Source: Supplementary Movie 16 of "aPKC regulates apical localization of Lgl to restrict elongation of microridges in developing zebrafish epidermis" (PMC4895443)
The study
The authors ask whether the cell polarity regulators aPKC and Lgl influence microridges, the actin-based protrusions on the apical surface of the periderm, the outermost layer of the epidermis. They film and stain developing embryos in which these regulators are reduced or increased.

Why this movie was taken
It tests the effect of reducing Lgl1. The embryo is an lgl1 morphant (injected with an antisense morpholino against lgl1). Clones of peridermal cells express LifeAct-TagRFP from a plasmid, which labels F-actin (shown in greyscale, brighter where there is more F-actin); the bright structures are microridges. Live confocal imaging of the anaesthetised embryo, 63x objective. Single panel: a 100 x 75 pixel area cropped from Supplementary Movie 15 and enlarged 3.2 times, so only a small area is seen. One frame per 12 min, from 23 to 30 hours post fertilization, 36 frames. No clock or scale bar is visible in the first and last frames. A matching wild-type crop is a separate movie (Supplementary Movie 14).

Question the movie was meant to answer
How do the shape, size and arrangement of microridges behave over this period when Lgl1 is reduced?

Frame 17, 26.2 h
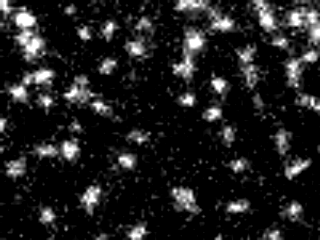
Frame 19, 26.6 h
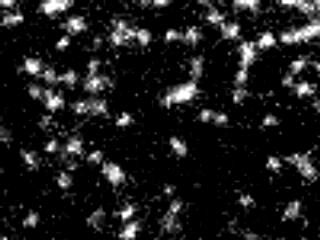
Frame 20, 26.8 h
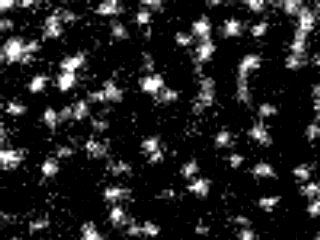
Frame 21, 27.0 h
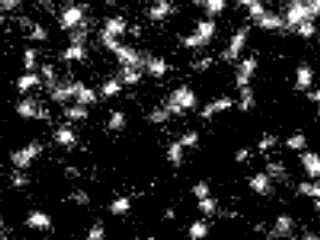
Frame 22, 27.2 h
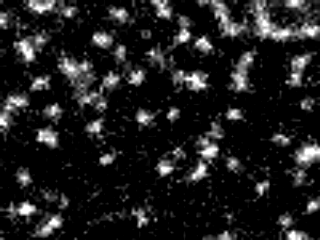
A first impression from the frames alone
Two side-by-side upright columns recur at a roughly fixed spacing, like a template for parallel ridges. Frames: upright or steep columns stand side by side at 26.2, 26.8, 27.2 and 27.6 h, one at the known recurring site and one at a second site whose distance from the first changes little. Upright bodies are also near the second site at 25.8 and 27.0 h; it is weak or unclear at 26.4 and 27.4 h. A third column on the inner side at 26.2 and 26.8 h has similar spacing. The summary says no parallel ridges form, which holds for smooth, lasting ridges but may miss this order. Established: mature periderm carries spaced ridges. Inference: the cortex may keep a spaced pattern of preferred positions while the actin filling it turns over, so reduced Lgl1 could spare ridge placement but not consolidation. Chance recurrence in a dense field of protrusions is the main alternative.

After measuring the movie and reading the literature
Two neighbouring actin protrusion sites stay put
In one skin cell of one zebrafish embryo with reduced Lgl1, two neighbouring spots kept carrying upright actin protrusions in all eight frames over 1.4 hours, while most of the surrounding pattern changed between frames; whether these are two lasting ridges, refilled places or a fold is not known.

The tests that would settle the interpretation cannot be run here: faster filming of this site, a membrane or depth marker, and a second lgl1 embryo. What follows is one pair of sites in one cell.

The cell has reduced Lgl1, and its surface carries short actin protrusions that do not join into long ridges. The first reader saw two upright columns side by side near a three-cell contact and proposed a hidden template for parallel ridges.

The pair is real and steadier than described. Both sites carry a body in eight of eight frames from 26.2 to 27.6 h, 52.5 px apart. Thirty sets of randomly shifted frames reach four to seven of eight, and wild-type windows three to six. The average of these frames has vertical bands stronger than any of 150 shifted sets, with no horizontal counterpart. The first column carries most of this. The second alone does not pass a field-wide test (p about 0.1), and the third is not supported.

The first site is notable for its memory. Wild-type protrusions filmed every 30 s, at an earlier stage, lose their pattern within 12-24 min, and the lgl1 field does much the same between frames; at the first site correlation is 0.31 at 12 min and 0.33 at 96 min, the latter from four frame pairs. No other place in the crop comes close in frames 13-24 (0.271 against 0.099). It is not unique among cells, however: stable spots as strong or stronger occur later in other lgl1 and wild-type cells of the larger movies.

The template is not shown. Two pinned short ridges with changing outlines would look the same at this frame rate. A fold or deeper bundle by the contact, which changes shape in these frames, is also open. A template should give more than two bands, and none was found. The spacing is somewhat larger than ridge spacing in the 27-30 h movies (32-48 px) and far larger than published for 48 h. Attempts to look for pairs in other cells failed their positive control, so repetition is unknown. Nothing here ties the pair to Lgl1.

The source paper reports only that ridges fail to fuse and stay short; Figs 1, 3, 4 and Supplementary Fig. 2 show no position analysis. The nearest published result is that ridge patterns are maintained while single ridges shift and actin turns over (PMC4309568). What is left is a single early, local example, with periplakin as an untested candidate anchor (PMC7535935).

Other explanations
1. Fixed positions refilled by new actin (the reader's template), about 20%. For: low but flat correlation, rapid turnover in wild type. Against: two sites only, no third band, no right-angle or field-wide order, positions do not covary. Missing test: filming every 10-30 s.
2. A fold or deeper actin bundle by the three-cell contact, about 22%. For: a spike forms at the contact in frames 19-26 and streaks lie along this cell's margin. Against: the bodies look like apical protrusions and break into dots. Missing test: a membrane label or depth series.
3. Chance, about 8% for the pair, less for site 1. Against: shifted-frame tests. For: the second column alone is p about 0.1, and the window was chosen by eye.
A role for Lgl1 is untested: one cell, and stable spots of similar strength occur in wild type.

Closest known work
Nearest: PMC4309568 (opened). Wild-type ridges at 2.5 dpf constantly bend, merge and break 'although the overall pattern is maintained over time', with actin replaced within minutes. Same: lasting arrangement over changing actin. What is left as new: one pair of fixed sites, for 1.4 h, in a field of short protrusions in an lgl1 morphant.
PMC7535935 (opened): at 19 hpf periplakin forms longer, more continuous structures than F-actin and seems to precede actin after division; ridges are less stable at 24 than 48 hpf. A possible anchor, not tested here.
PMC10238495 (opened): pattern wavelength 0.60-0.66 um, parallel order by 96 hpf. The spacing here is far larger, which speaks against a mature-ridge template; this paper's own 27-30 h movies gave about 1.9-2.8 um on the same assumed scale, so method or scale may differ.
PMC6704121 (opened): protrusions and ridges are prominent first at the cell periphery.
PMC4895443: the source.

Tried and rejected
- Whole-frame registration gave unreliable shifts, so the test on junction-registered frames could not be done.
- Matching the crop to the parent by template failed.
- Two surveys of stable spots were contaminated by cell junctions; replaced by checks. Tiles near the drawn box in a check may be inflated.
- Pair test in other cells: failed its positive control (6 of 8, at another place), so its negative result does not count.
- First pair null used one gap fewer than the data; repeated with equal gaps, its maximum rose from 5 to 7 of 8.
- Third column and rigid co-movement rejected.
- Autocorrelation peak at 48-56 px comes from the same few bands; not counted as periodic order.
- Rotated-frame nulls were not run; right-angle pairs were.

